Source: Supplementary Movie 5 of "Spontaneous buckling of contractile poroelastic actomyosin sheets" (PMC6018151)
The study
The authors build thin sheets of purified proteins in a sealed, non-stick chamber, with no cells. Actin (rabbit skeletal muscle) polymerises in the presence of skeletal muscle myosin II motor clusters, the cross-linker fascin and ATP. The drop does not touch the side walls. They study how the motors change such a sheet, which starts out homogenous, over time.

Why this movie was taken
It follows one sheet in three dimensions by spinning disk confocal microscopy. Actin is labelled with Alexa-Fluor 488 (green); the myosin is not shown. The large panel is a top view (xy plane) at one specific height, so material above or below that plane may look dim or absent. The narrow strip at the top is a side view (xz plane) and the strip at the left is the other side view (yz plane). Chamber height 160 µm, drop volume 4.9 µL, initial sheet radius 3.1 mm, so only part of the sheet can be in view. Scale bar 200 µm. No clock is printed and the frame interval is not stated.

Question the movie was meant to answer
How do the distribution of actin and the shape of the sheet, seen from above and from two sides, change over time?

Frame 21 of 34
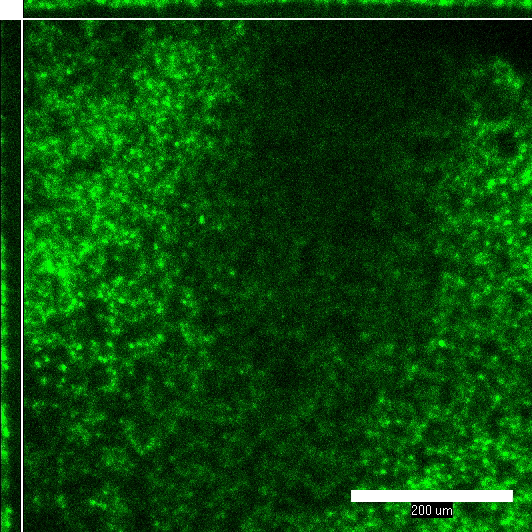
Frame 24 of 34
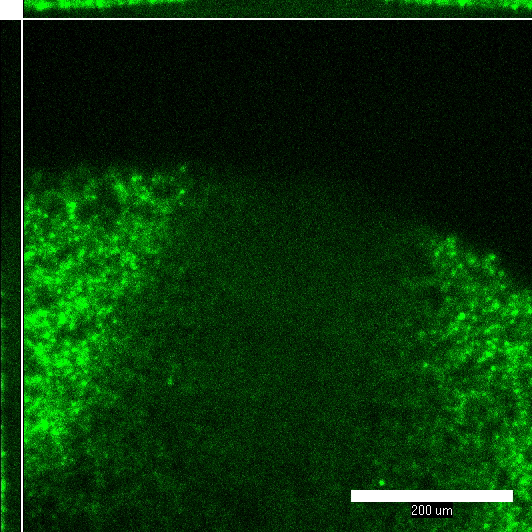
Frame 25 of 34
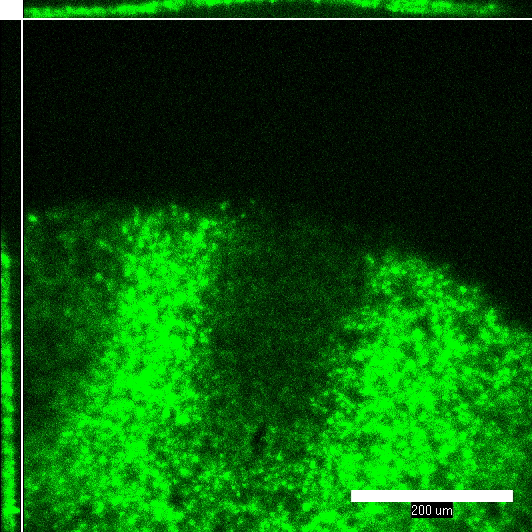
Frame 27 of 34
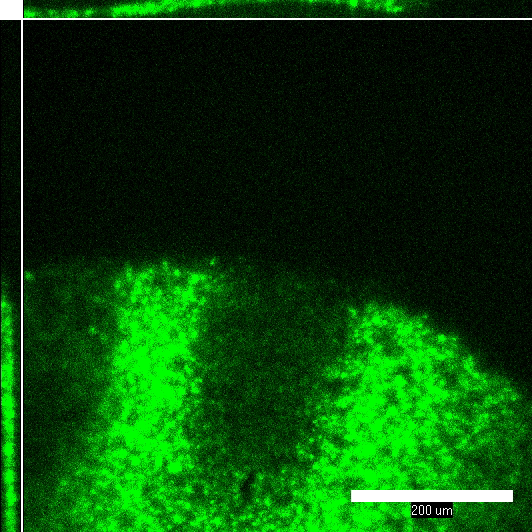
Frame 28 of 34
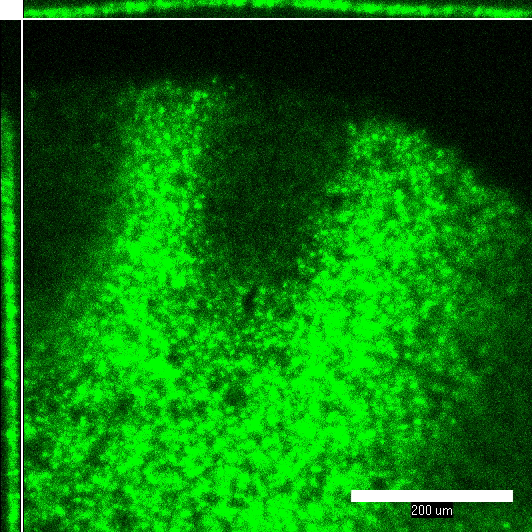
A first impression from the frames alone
A material-locked fold is strongest at the free edge and dies out toward the interior. The frames show one continuous arch in side view, with a valley widest at the rim and closing inward. The same foci and pores border it from frame 25 on. No external force is applied, so the sheet appears to generate its own shape. The form fits a rim too long for the interior it is attached to, or a stiffer, earlier-compacted margin. Yet within the window the late shortening along the rim is nearly equal at every distance from the edge, so the mismatch was probably set earlier or elsewhere.

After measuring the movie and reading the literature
Shrinking protein sheet ruffles at its edge
A self-shrinking sheet of muscle proteins ruffles at its free edge, as its authors reported; tracking one such ruffle in one sheet adds that, only while it grows, the sheet shortens markedly more along the edge than toward its centre, by roughly the extra length the ruffle could hold.

First, what could not be tested. All strain results come from one fold in one gel. No other opened movie allows the same tracking, and without the full image stacks I cannot rule out bias from seeing foci only where the sheet crosses the focal plane.

The sheet shrinks without external pull and bends late into a ruffle at its free rim. The valley is deepest over the first 170 pixels from the rim and gone by about 320. A tilted fold cut by one plane could look alike, so I used the side cuts, which sit at fixed positions. When the field was moved between frames 27 and 28, the cut went from 58 to 236 pixels deep and the arch fell from 14.5 to 10.5 slices. Two of two other buckled gels in 3D fade the same way by eye. Growth in time and clipping blur the exact profile.

'Material-locked' is not established: a rigid shift fits almost as well as tracked motion, and the valley edges drift through the material.

Shortening along the rim is nearly equal at all depths, late and during folding. The telling comparison is between directions. Before the fold shows, along-rim shortening exceeds radial by 9-10%. As the fold rises the ratio climbs to 1.23, 1.35, 1.40 and 1.46, then falls to 1.21, 1.13 and finally 1.04-1.09. Isotropic controls gave 0.99-1.03. The surplus adds to 4.3-6.4%, depending on the baseline; the fold, with the amplitude in Fig. 2b, stores about 3.8%. That the fold takes up the surplus is inference. Against a neat picture, the asymmetry also exists inside the left flank (and the right flank in 21-24), reverses on the right flank in frames 25-27, is absent close to the rim then, and radial strain is not ordered by depth in 22-24.

The paper already shows this fold in this gel (Fig. 2; Supp. Fig. 7) and explains buckling by a rim that stops densifying while the interior goes on, apparently with a fixed perimeter. My tracking agrees with the sense of this. It also qualifies it: contraction here is not isotropic throughout, in projection, and the folded rim loses a further 5.7% after frame 28, more than the fold could hide. The fixed-perimeter statement was about another gel, so this is a qualification only.

The finding is in the source paper; the directional strain time course is a modest addition. A second gel and full stacks would test it.

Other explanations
1. Tilted fold of constant amplitude cut by one plane: would also give a closing valley. Against: crest and left trough return to the plane from opposite sides, lower arch at the deeper cut one frame later, 3D renderings. For: right trough does not close. About 10% as main cause.
2. Re-centring artefact: field moved at 24-25 and 27-28 and depth reset at 24-25; Supp. Fig. 7 marks one late shift in red. Not an explanation of the fold within 28-34. Under 3%.
3. Radial convergence of fixed-angle folds: rim radius 523 px predicts narrowing to 0.46 at 280 px deep; observed about 0.69. Contributes.
4. Strain asymmetry is a purely in-plane velocity profile that accompanies buckling without being taken up by it, or a bias because foci are seen only where the sheet crosses the plane. About 35%. For: points (a)-(c) above. Against: timing follows the fold. Tracking bias in a flat image is excluded by controls; out-of-plane bias is not.
5. Stiffer or earlier-compacted margin: not testable here.
6. Chamber contact: surfaces are non-stick and drops avoid side walls, but the crest leaves the imaged depth in 20-27, so contact with the top is not excluded.

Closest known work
Nearest: PMC6018151 (source, opened). Same gel, fold and qualitative cause; left as new is only the time course of along-rim against radial strain and its size compared with the fold. PMC5007339 (opened, passages): actomyosin contraction scales with region size, fastest at its periphery; no sheet folds found in the passages. PMC7841157 (opened, passages): hydrogel sheets with imposed contraction patterns take 3D shapes; not self-generated. PMC5067607 (abstract only): boundaries steer active gel contraction. PMC5658384 (abstract only): curvature instability of colloidal membranes on crystallising. Searches in checks gave no strain map of a free buckling actomyosin sheet.

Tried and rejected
Material-locking by advection: not discriminating. Amplitude from Movie 4: clipped. Movie 9 perimeter and rim density: projected outline only and clipped playback. The first 20-21 strain estimate, at the edge of the search range, was replaced with a wider search. Fold width across 24-25 and 27-28: rejected because of re-centring. Not run: a control for sheet height change out of the plane, which needs the full stacks, and a second gel.

